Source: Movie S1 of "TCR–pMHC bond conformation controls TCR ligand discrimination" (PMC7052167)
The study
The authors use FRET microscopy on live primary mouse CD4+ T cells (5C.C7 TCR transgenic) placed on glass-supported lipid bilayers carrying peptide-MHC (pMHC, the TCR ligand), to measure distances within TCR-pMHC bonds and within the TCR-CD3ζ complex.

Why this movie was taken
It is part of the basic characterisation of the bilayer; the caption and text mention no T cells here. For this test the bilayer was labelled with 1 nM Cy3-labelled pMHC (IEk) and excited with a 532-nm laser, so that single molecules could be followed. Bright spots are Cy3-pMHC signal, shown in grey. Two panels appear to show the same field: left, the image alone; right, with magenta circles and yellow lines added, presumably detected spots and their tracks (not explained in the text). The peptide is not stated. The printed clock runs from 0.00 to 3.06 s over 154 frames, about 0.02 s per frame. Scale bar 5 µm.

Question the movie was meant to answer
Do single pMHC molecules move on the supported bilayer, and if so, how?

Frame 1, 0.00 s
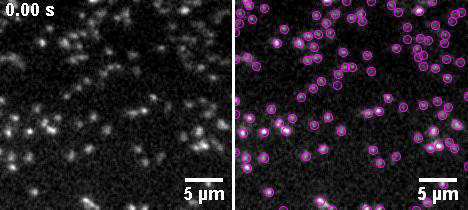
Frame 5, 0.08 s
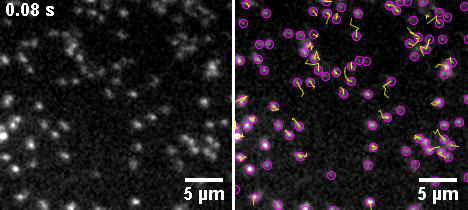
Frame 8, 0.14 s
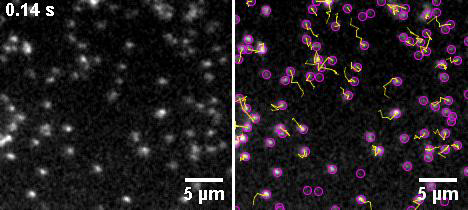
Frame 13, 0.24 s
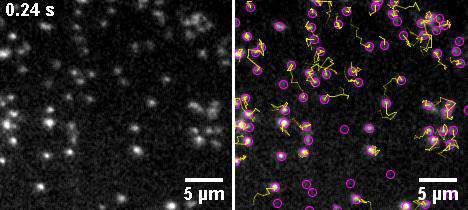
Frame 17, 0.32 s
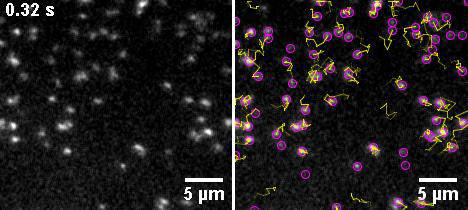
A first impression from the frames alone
The Cy3-pMHC diffuses several times faster than the other reported values. Basis: the summary gives 4-5 µm²/s from linear mean squared displacement and a similar rate without linking, against roughly 0.4-0.9 µm²/s in the cited reports and in the FRAP movie if its clock is in minutes. The frames visibly support steps of several tenths of a micrometre to about 1 µm in 20 ms. Inference: the protein may add little drag to its lipid anchor, the two experiments may differ in temperature, density or lipid, or part of the Cy3 may sit on a faster species such as a single-anchor or detached fragment. A scale or clock error would also do it.

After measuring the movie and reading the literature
Fast pMHC diffusion may be a scale-bar error
At its printed scale this one movie shows labelled molecules diffusing at about 4-5 µm²/s, but the image looks enlarged about two-fold, and if the scale bar was not corrected for that (likely, not proven) the real value would be near 1.3 µm²/s, close to ordinary reports.

The test that would settle this, the raw file's pixel size, binning and frame interval, cannot be run here, and the supplementary figure plotting the measurement (Fig. S2) was not available. Everything below concerns one movie of one field.

Seen: taken at its printed bar and clock, the movie shows fast motion. Isolated spots (1038 steps) move a median 0.44 µm in 20 ms. A pair-correlation estimate that needs no linking gives about 4-5.5 µm²/s, consistently in three of three time blocks, whereas simulated movies at 0.6 and 0.9 return 0.5-0.9 with the same code. The exact value is soft, because the mean squared displacement bends upward more than in simulation, and I discount the image-correlation slope since a time-shuffled control gave a similar figure. The gap to other values is real: 0.60 in the paper's Fig. 2f, 0.72 on a comparable POPC/NTA bilayer (PMC8096839), and roughly 0.5-0.8 from the FRAP movie if its clock is in minutes.

The best explanation is an uncorrected scale bar, about 65% likely. Background noise in Movie S1 is correlated as if the image had been enlarged about two-fold; the match is close vertically and poorer horizontally. The bar nevertheless implies 0.13 µm per displayed pixel, the size of one raw pixel for the stated camera and objective (a check and established knowledge). There is one precedent among four other movies examined for scale: S4 prints the same 0.13 µm on a visibly enlarged image, making its T cell 46 µm wide. S3 and S5 have believable cells. Spots in S1 are too wide for the printed scale, but also somewhat too wide for the halved one, so this is weak support. Halving the scale would bring D to about 1.3.

Against this: S4's enlargement is three-fold, not two-fold; the FRAP movie carries a different calibration, so the lab did not use one fixed number; and a camera binned 2x2 with a correct bar would leave the same noise pattern. Clock error is also possible, since the FRAP clock (4.8 s) and Methods (10 s) disagree. A fast minority species is not supported, but a fast species carrying nearly all the Cy3 was not tested.

Verdict: the speed at printed scale is confirmed. Of the causes the first reader listed, the scale-error clause is the best supported; the biological causes are untested. Cause in S1 is inferred, not shown, and nothing new about pMHC mobility is established.

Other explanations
1. Scale and clock correct (2x2 binning), real D about 4-6 µm²/s: about 15%. For: printed values as they stand; S2 shows calibrations differ between movies; His6-eGFP on free-standing GUVs reached 4.36. Against: the paper's own 0.60, 0.72 on a similar supported POPC/NTA bilayer, spot widths (weak) and the S4 precedent.
2. Clock error, alone or with scale: about 12%. For: the FRAP movie prints 4.8 s steps where Methods say 10 s. Against: 5-10 ms exposures fit 20 ms frames. Not testable here.
3. Faster species (single-anchor or altered Cy3 carrier): about 5%. A slow majority plus fast minority is not supported: the two-component fit put 1-2% of spots in a near-static class at lags 1-5, and 25% slow molecules in one simulation lowered the estimates. But if nearly all Cy3 were on a fast species, these tests would not see it; needs gel or two-colour label.
4. Tracking error, drift or noise: under 3%. Against: linking-free estimate in 3 of 3 blocks and slow simulated controls, small peak shift.
5. Temperature, density, lipid or anchor differences may explain the two-fold gap left after correction; untested.

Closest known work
Nearest: PMC8096839 (opened, passages): POPC with 2% Ni-NTA-DGS on glass, His-tagged TCR-ligand sensor, single-molecule MSD, D = 0.72 ± 0.02 µm²/s. Same kind of bilayer and method; different anchor and NTA fraction.
PMC7052167 (opened, source): same reagent, free pMHC 0.60 µm²/s.
PMC4625048 (opened, passages): His6-eGFP on DGS-NTA(Ni) GUVs, 4.36 falling to 1.90 µm²/s with more NTA lipid; same chemistry, but free-standing membrane and another protein.
PMC4021860 (opened, passages): TrackArt software; fast lipid-probe component 2.57 µm²/s on mica.
PMC4704007 (abstract opening only): lipid dye on supported bilayer, about 2-3 µm²/s.
What is left as new: no biology established; only a probable scale fault in a supplementary movie.

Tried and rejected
- Repeated frames and large drift: rejected.
- Image-correlation slope as independent support: withdrawn, because the shuffled null gave a similar number.
- Two-component fits at lags 6-8: unstable.
- FRAP width fit: 0.52 or 0.79 µm²/s at 4.8 s per frame, 0.25-0.38 at 10 s; saturation in the bleached spot and the choice of reference make it good to about a factor of two.
- Fig. 2a spot width as a scale check: inconclusive.
- 3x enlargement of S1: less well matched by simulation but not fully excluded by the x spectrum; it would give D about 0.6.
- Block periodicity in S1: dominated by compression.
- Authors' overlay circles and tracks: not decoded.

